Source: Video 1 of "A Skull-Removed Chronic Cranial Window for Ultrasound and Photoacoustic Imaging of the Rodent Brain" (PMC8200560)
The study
The authors remove the top of the mouse skull, suture the scalp back over the opening and let it heal. They then test this hidden window with ultrasound and photoacoustic imaging, including functional imaging of blood changes during forepaw stimulation.

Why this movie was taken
It is the no-stimulation member of a midbrain set; the other two have left or right forepaw stimulation. A skull-removed mouse (CD-1 Nude in the main methods; strain not restated here) is under about 1% isoflurane. One coronal plane is imaged by ring-array photoacoustic computed tomography at 850 nm, with no injected label reported. Grey shows the structural photoacoustic amplitude (light absorption, mainly by blood). The black-red-yellow-white overlay shows fractional signal change (ΔPA/PA, 0 to 16%) relative to images without stimulation. Single panel. Laser pulses at 10 Hz; frames with breathing motion were removed, and no clock is printed, so elapsed time is unknown. Scale bar 3 mm.

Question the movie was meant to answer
How much does the photoacoustic signal in this plane change over time without external stimulation, and where?

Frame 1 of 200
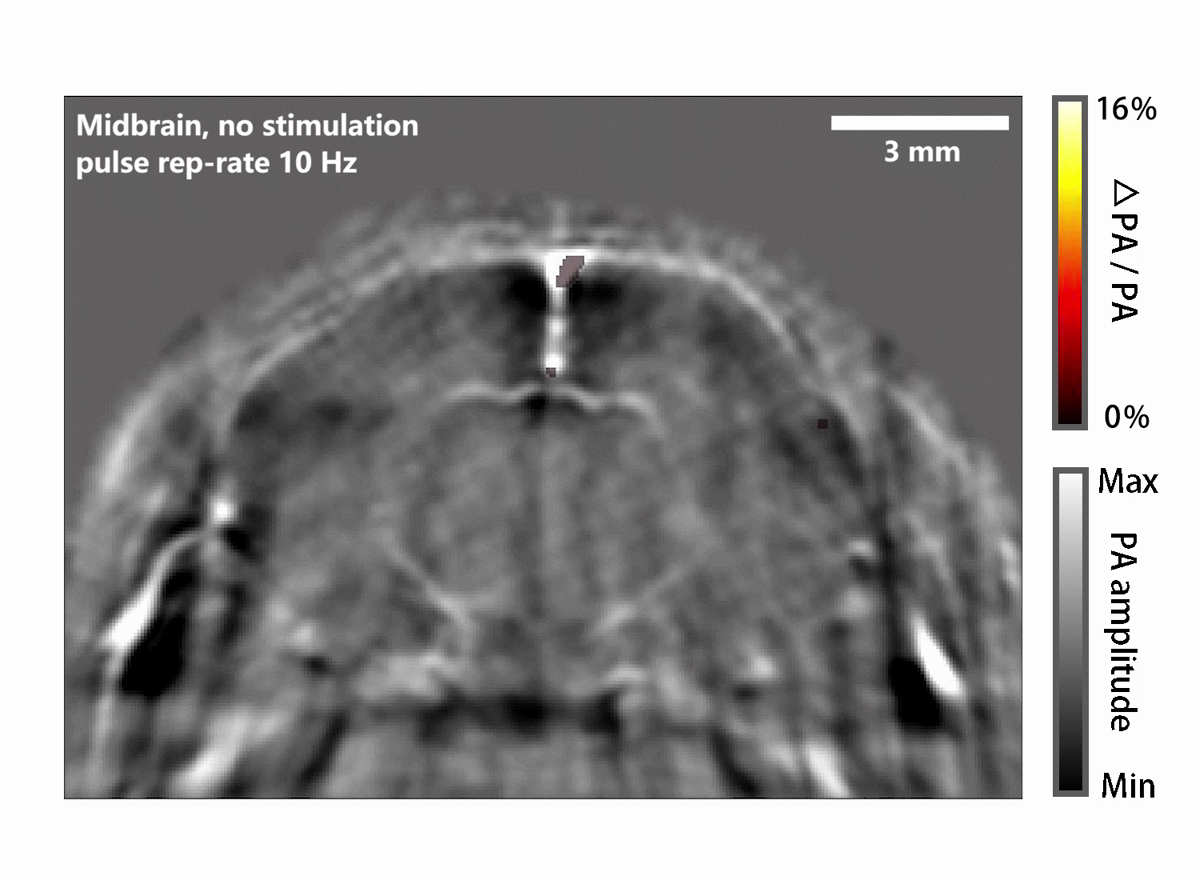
The anaesthetized mouse brain is seen here in coronal section through its own blood. At 850 nm haemoglobin is the main absorber, and oxyhaemoglobin absorbs more than deoxyhaemoglobin, so the signal follows local blood volume and, to a lesser degree, oxygenation. The superior sagittal sinus, the large vein draining the cortex, is probably the intense triangular source at the dorsal midline. Below it, blood vessels in the fissure between the hemispheres form a bright vertical line, ending just above thin arched structures that are probably vessels along the corpus callosum or hippocampal border. Cortex flanks the midline, with deeper brain tissue below.

In other work, active neurons make nearby arterioles dilate, raising blood volume and oxygenation over seconds. Without forepaw stimulation, this movie tests how much the signal wanders from spontaneous vascular fluctuation, breathing, pulsation and noise.

The brain begins near baseline: the ΔPA/PA overlay marks only one side of the sinus, a speck at the foot of the midline vessels and another in one lateral cortex, all near the bottom of the scale. No broad cortical region is engaged. The one-sided sinus patch could reflect changing venous blood volume, but slight vessel displacement against so steep an edge would look similar.

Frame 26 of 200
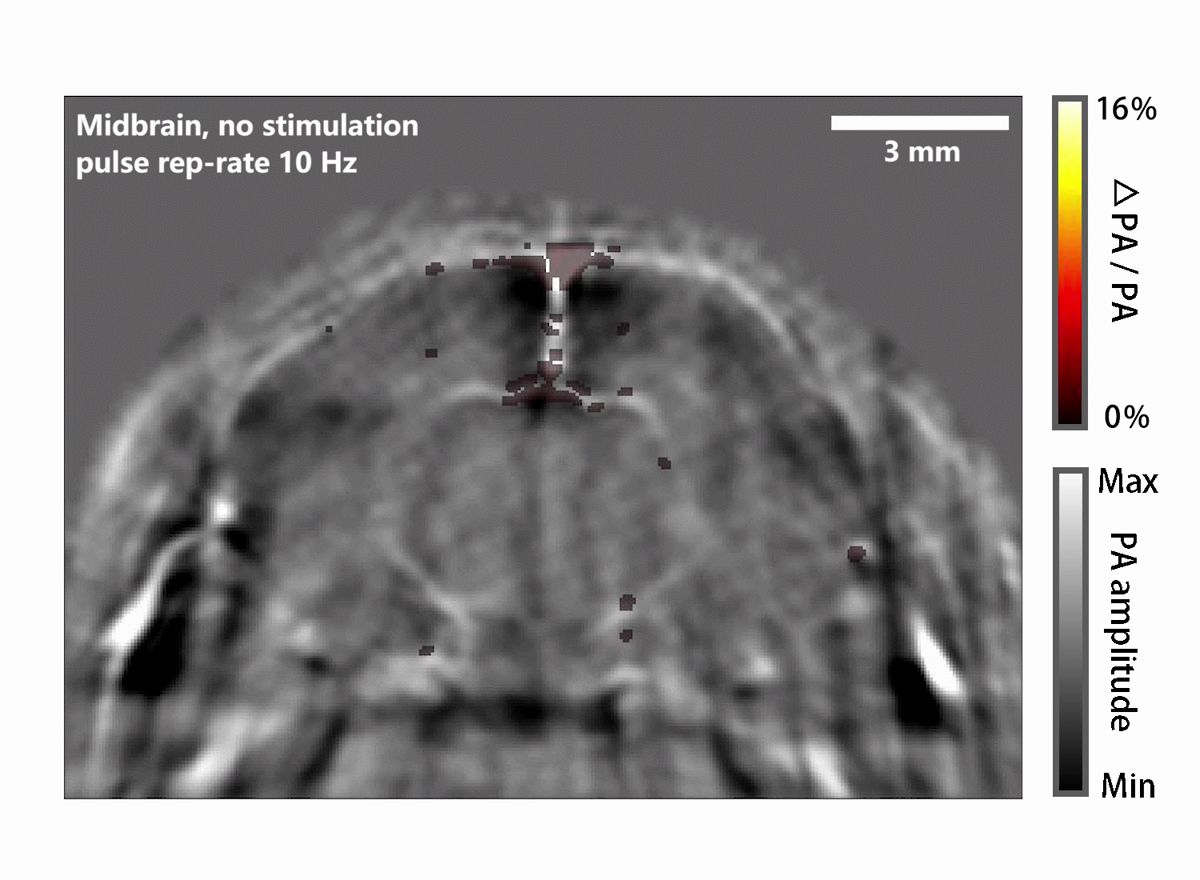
The midline vessels flicker between near baseline and a joint low-level change. ΔPA/PA is patchy on the presumed sagittal sinus and the foot of the fissure vessels up to frame 13, and shrinks to a single sinus patch by 15. At 18 and 21 it covers most of the sinus, stretches of the dorsal brain surface on both sides, parts of the fissure vessels and the central arch below them. It is nearly gone at 23 and back at 26 in the same places. The overlay stays near the bottom of the scale, at roughly half a percent.

Each picture is held for two or three frames, so the change vanishes and returns from one picture to the next. Slow drift in blood pressure, CO2 or vessel tone under isoflurane would be expected to carry over between pictures, so it fits poorly; a pressure pulse, slight brain motion or laser variation fits better. Because the sinus is now marked across most of its width, a simple sideways shift is less likely than it seemed at first; vertical or out-of-plane motion remains possible. The marked dark flanks are probably reconstruction side lobes of the sinus, not responding cortex.

Elsewhere only isolated specks appear, a few recurring near lateral and ventral vessels. No broad cortical area is engaged, so nothing here resembles a localized neural response.

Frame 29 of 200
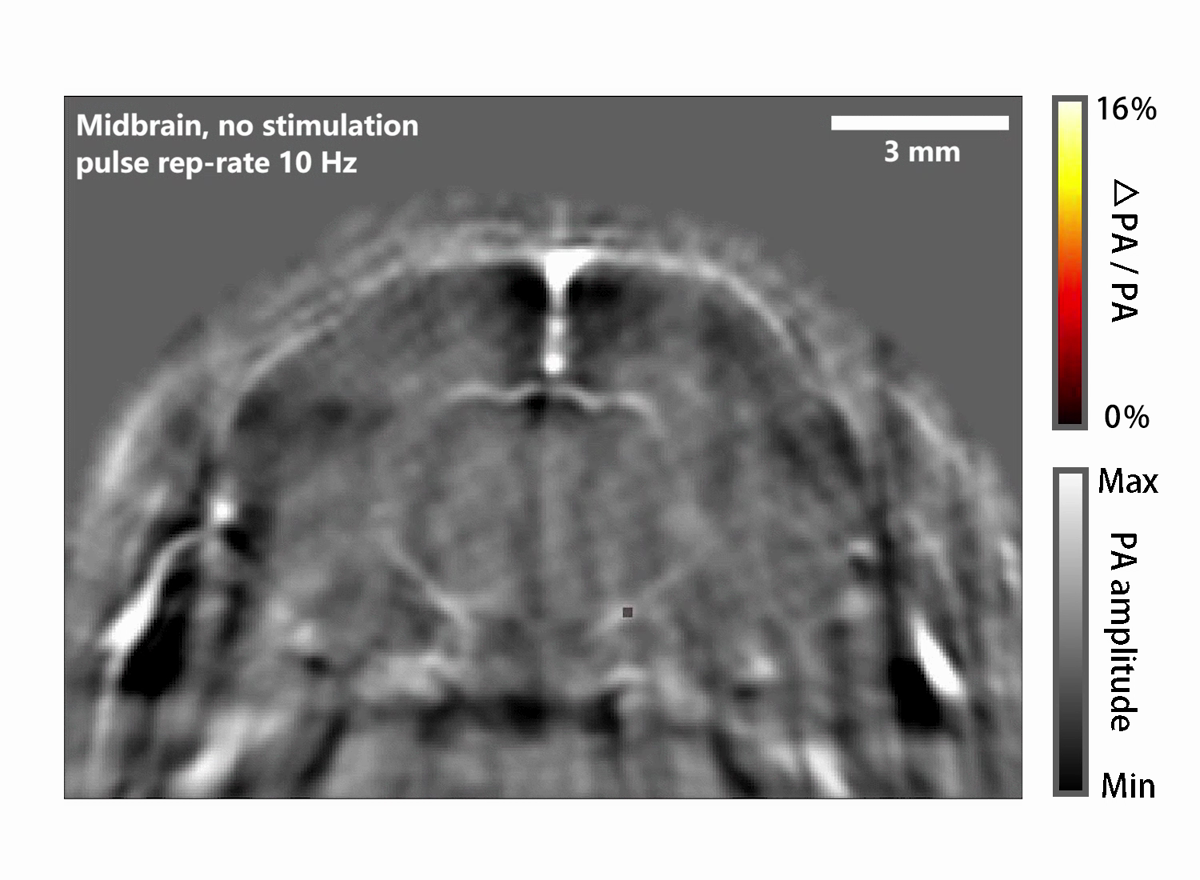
The midline vessels return to baseline together. ΔPA/PA disappears in a single picture change from the presumed sagittal sinus, its flanks, the fissure vessels and the central arch, leaving a single speck beside an oblique ventral vessel. The structural image looks the same as before and may be a fixed reference, so it cannot show whether the vessels moved.

Because the earlier change was near the bottom of the scale, a small fall in blood volume or oxygenation could take all these vessels below a display cutoff at once, making the ending look sharper than it was. Still, this second sudden clearing, after the one at frame 23, again speaks against slow drift in CO2 or vessel tone. A brief shift in venous pressure, slight brain motion left after breathing frames were removed, or varying laser energy are the likelier causes. With elapsed time unknown, these cannot be separated. The unstimulated midline signal thus wanders reversibly, and where it is marked the change is well under a few percent so far.

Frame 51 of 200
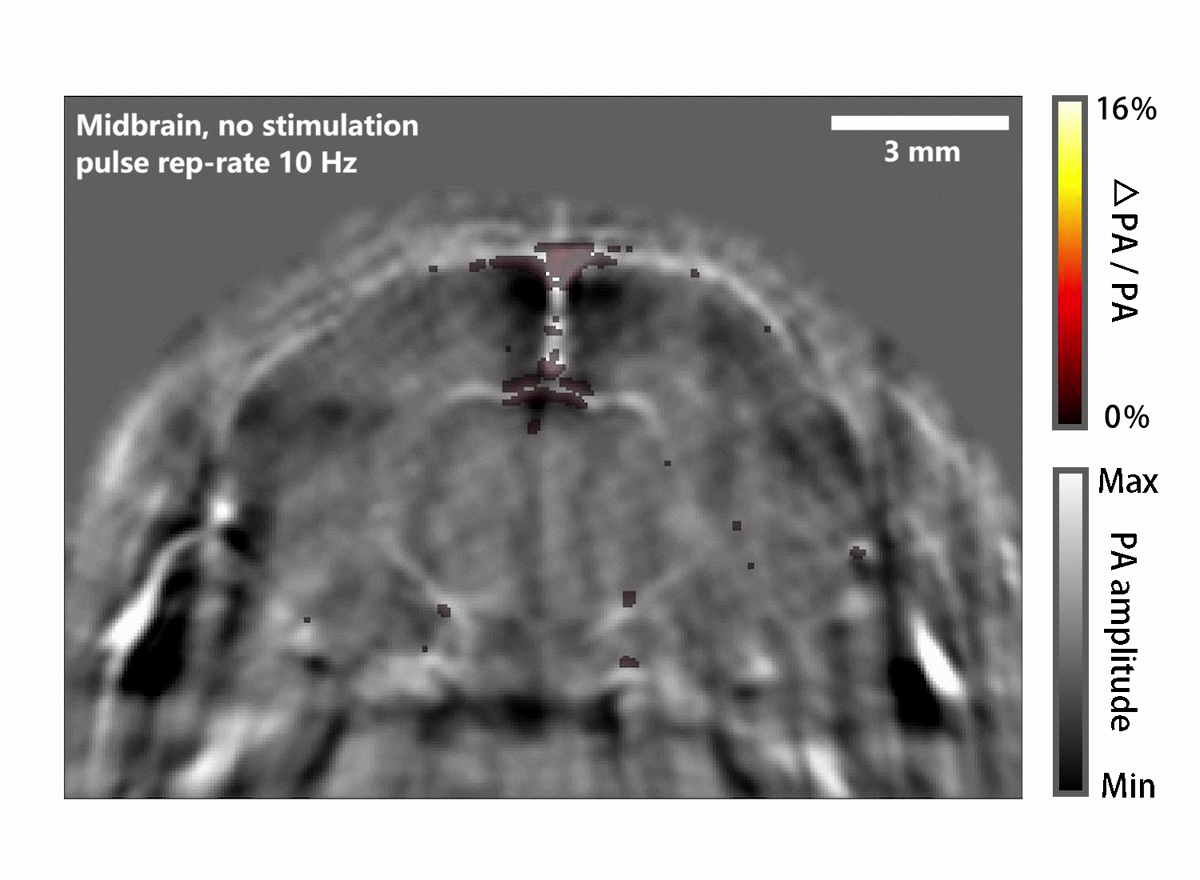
The midline vessels leave baseline again, together and in the same places as before. Through frame 47 ΔPA/PA shows only small, inconsistent patches on the presumed sagittal sinus, the largest at frame 32, and is absent at 43. It then marks about half of the sinus, the foot of the fissure vessels and a little of the arch at 48, and by 51 most of the sinus, its dorsal flanks, parts of the fissure vessels and the central arch, still near the bottom of the scale.

This recurrence makes random noise unlikely and points to an intermittent shared cause, such as a brief change in venous filling or a small movement of the midline. All marks lie within the brain outline, so the overlay may be confined there; the unmarked intense vessels near the skull base therefore say nothing about varying laser energy, which remains possible. Marks run as stacked bands along the arch and the sinus's upper edge, as slight vertical motion might produce, though reconstruction side lobes could do the same.

Cortex and deep tissue show only scattered specks, so no regional neural response is apparent.

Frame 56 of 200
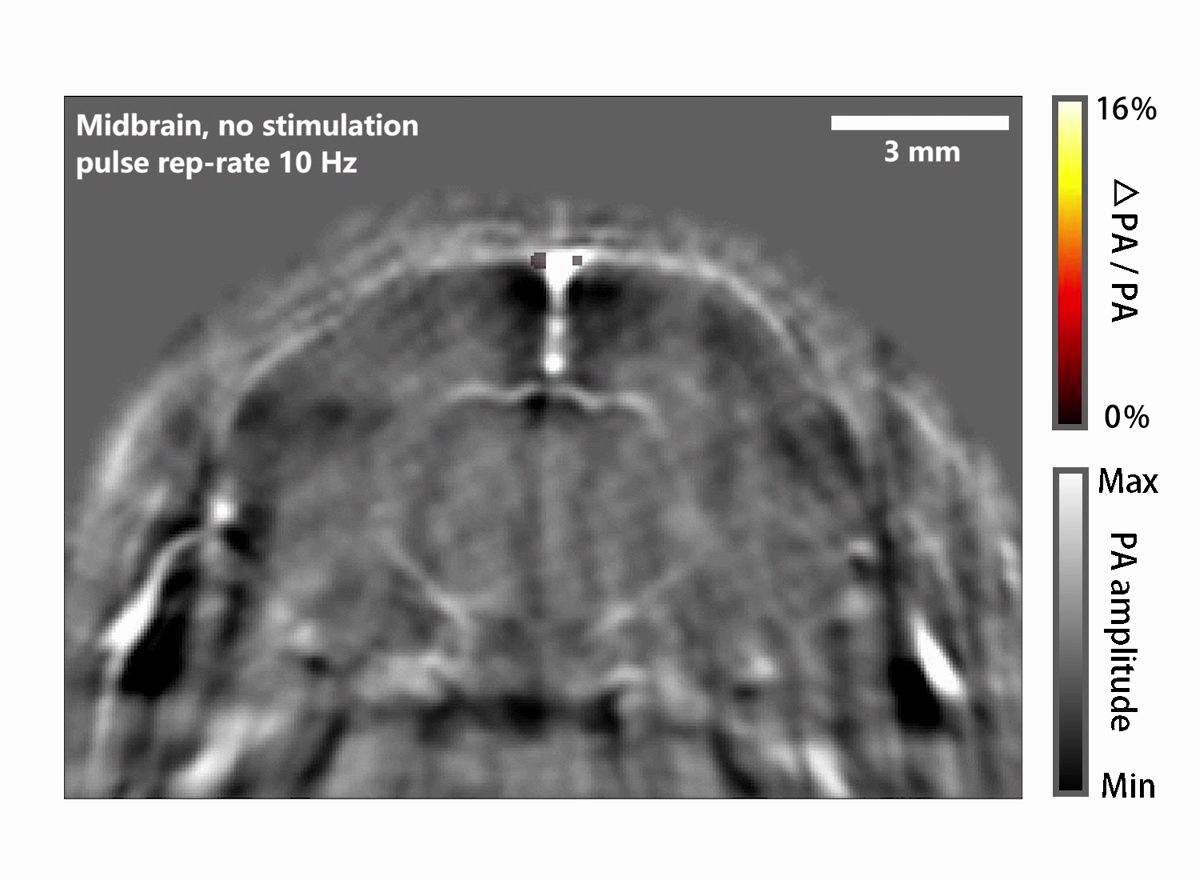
The midline vessels return toward baseline again, together and reversibly. By frame 54 ΔPA/PA has left the central arch and dorsal surface, lingering in oblique streaks on the presumed sagittal sinus and a speck at the foot of the fissure vessels. By frame 56 only two small patches remain, at the sinus's lateral margins, while the structural image is unchanged.

The sinus clearing last does not show blood draining in sequence: its strong signal may simply keep a small change detectable for longer. The remnants at its margins would fit slight motion or a small change in vessel width, but such small patches recur in quiet stretches and decide little.

The full pattern lasted only one picture, at frames 51 to 53, with partial marking before and after. That favours a brief, repeating disturbance, such as venous pressure shifts or residual motion, over slow vascular drift. Specks near the oblique ventral vessels persist at 54 and vanish by 56, and cortex stays unmarked, so no regional neural response is apparent.

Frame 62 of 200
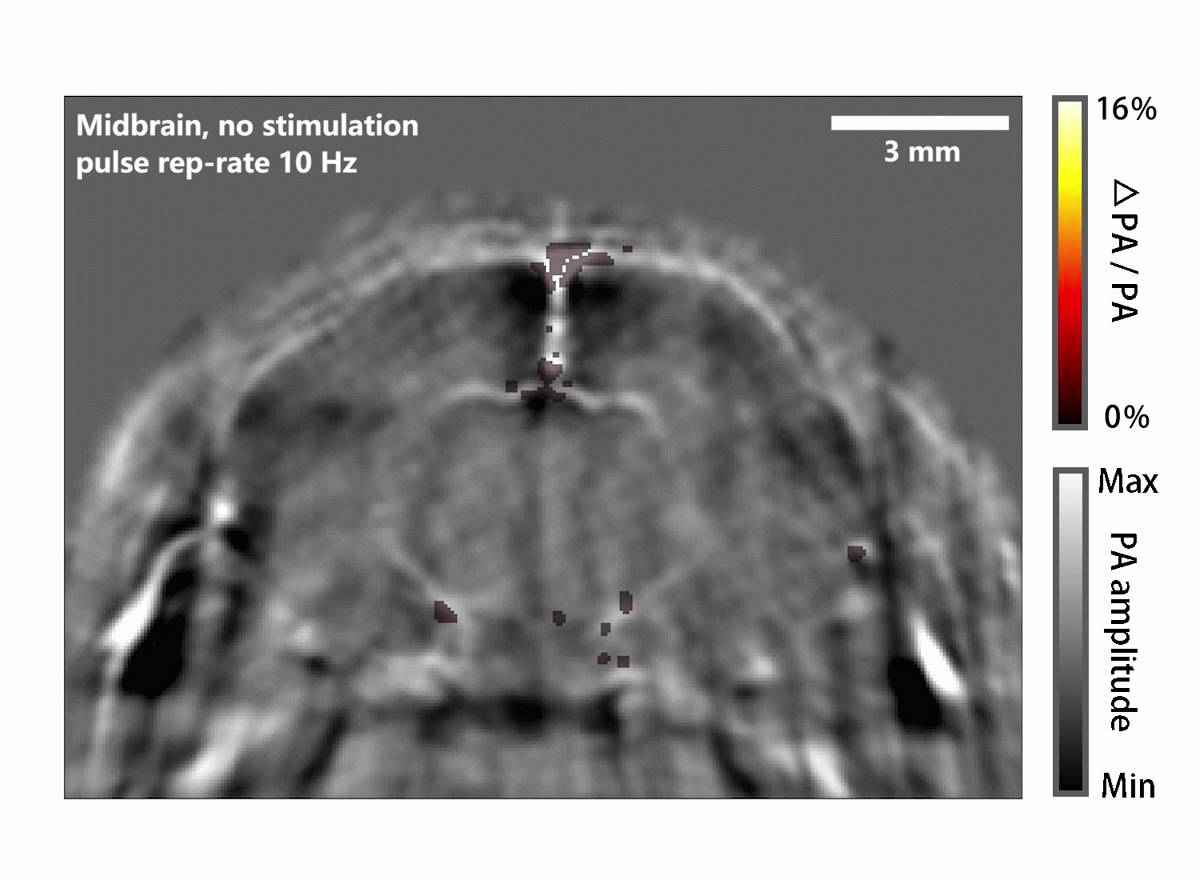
The midline vessels reach a fully quiet state and then leave baseline once more. At frame 59 no ΔPA/PA is marked anywhere, yet by frame 62 it covers most of the presumed sagittal sinus, the foot of the fissure vessels and the middle of the central arch, still near the bottom of the scale. The blank state shows that the midline signal is not permanently raised; it departs and recovers.

A thin unmarked seam crosses the sinus. If the overlay ignores the sign of change, such a seam could separate rising from falling signal, as slight vessel displacement would produce; an uneven rise in venous blood volume remains possible.

Deeper specks appear at the same time near the inner ends of both oblique ventral vessels and beside one lateral vessel. This hints at a brain-wide cause, such as a pressure pulse or residual breathing motion, though specks this small could be noise. Cortex remains unmarked, so no regional neural response is apparent.

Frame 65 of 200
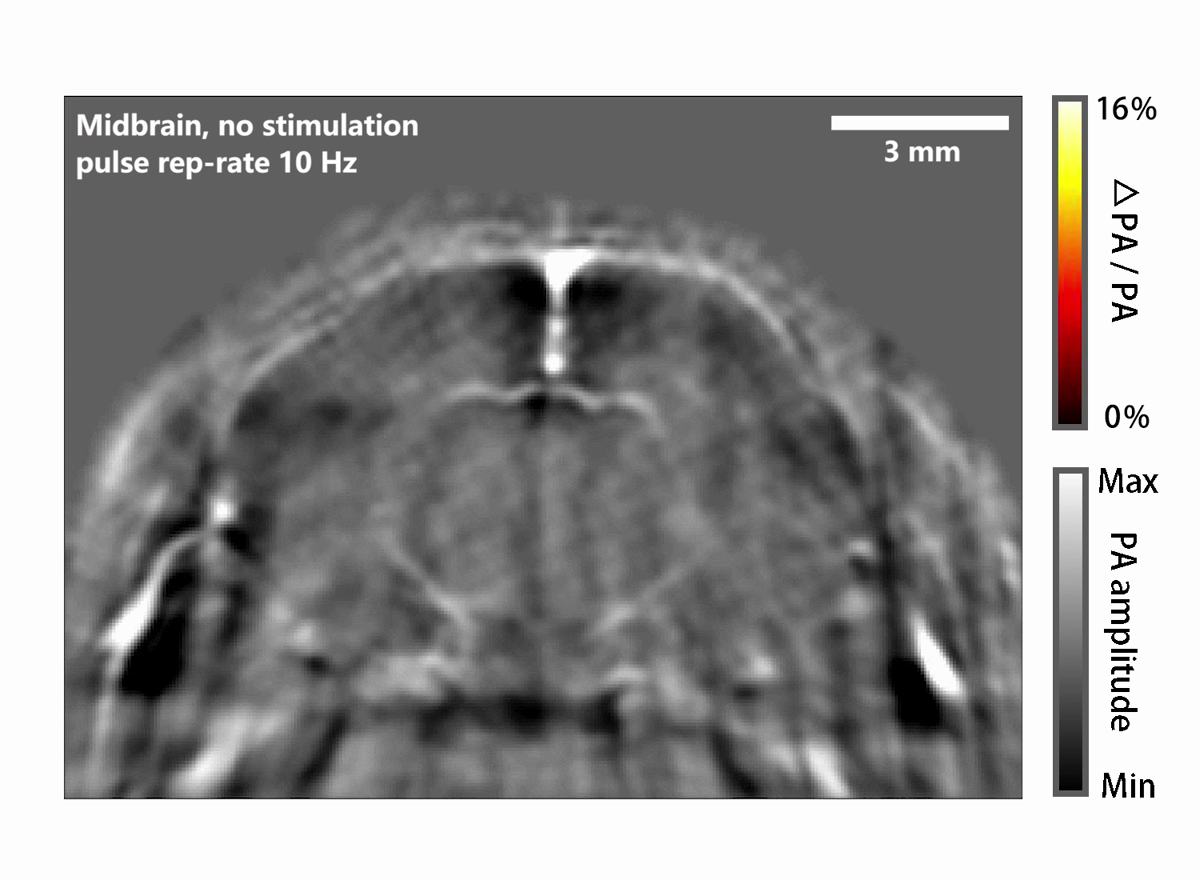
The midline vessels return to baseline again, and the rest of the plane goes quiet with them. By frame 65 ΔPA/PA has left the presumed sagittal sinus, the foot of the fissure vessels and the central arch, while the structural image is unchanged.

The specks near the oblique ventral vessels and the lateral vessel vanish too. Independent noise would probably have left a few behind, so this modestly supports a disturbance shared across the brain, such as a pressure pulse or residual breathing motion. It does not show that deep blood volume changed.

This episode fits entirely between two blank states, at frames 59 and 65, and occupies a single picture. That again favours a transient disturbance over slow vascular drift, although removed frames hide the true duration. Cortex remains unmarked, so the unstimulated plane can still settle below the display cutoff everywhere, with no regional neural response apparent.

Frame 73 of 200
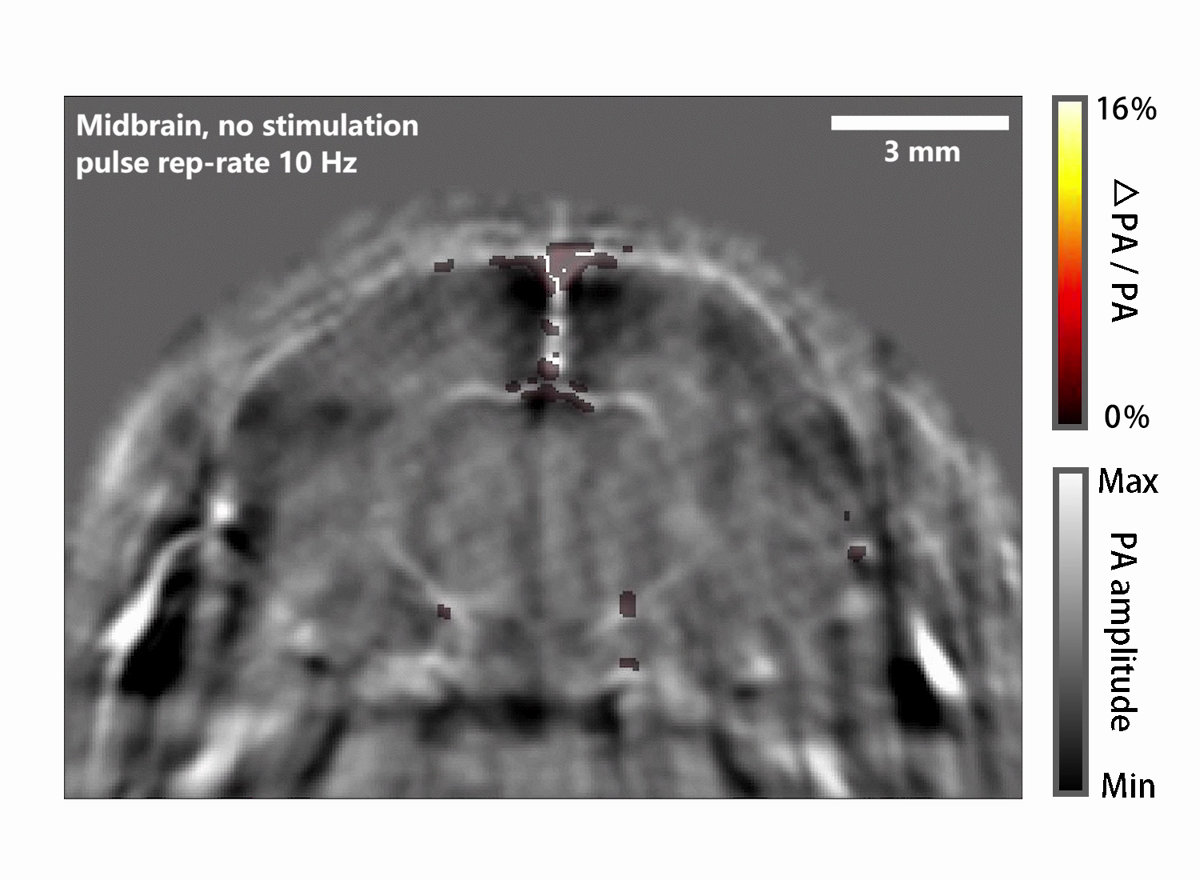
The midline vessels leave baseline again, in nearly the same places as before. From the blank state at frame 65, ΔPA/PA first returns to the upper edge and margins of the presumed sagittal sinus by frame 70. By frame 73 it covers most of the sinus, its dorsal flanks, parts of the fissure vessels and the central arch, still near the bottom of the scale.

Specks again mark the inner ends of both oblique ventral vessels and a lateral vessel, so these sites recur. Yet the oblique-vessel specks appeared at frame 68 with the sinus unmarked, then vanished as the sinus began to change. This weakens my suggestion that deep and midline changes share one brain-wide cause; local pulsation or noise may contribute.

The sinus's unmarked seam now runs down one side and across its lower end, with a separate strip at the opposite upper corner. Displacement in a varying direction could do this, as could uneven venous filling. Cortex shows no regional response, and removed frames prevent reading the recurrences as a rhythm.

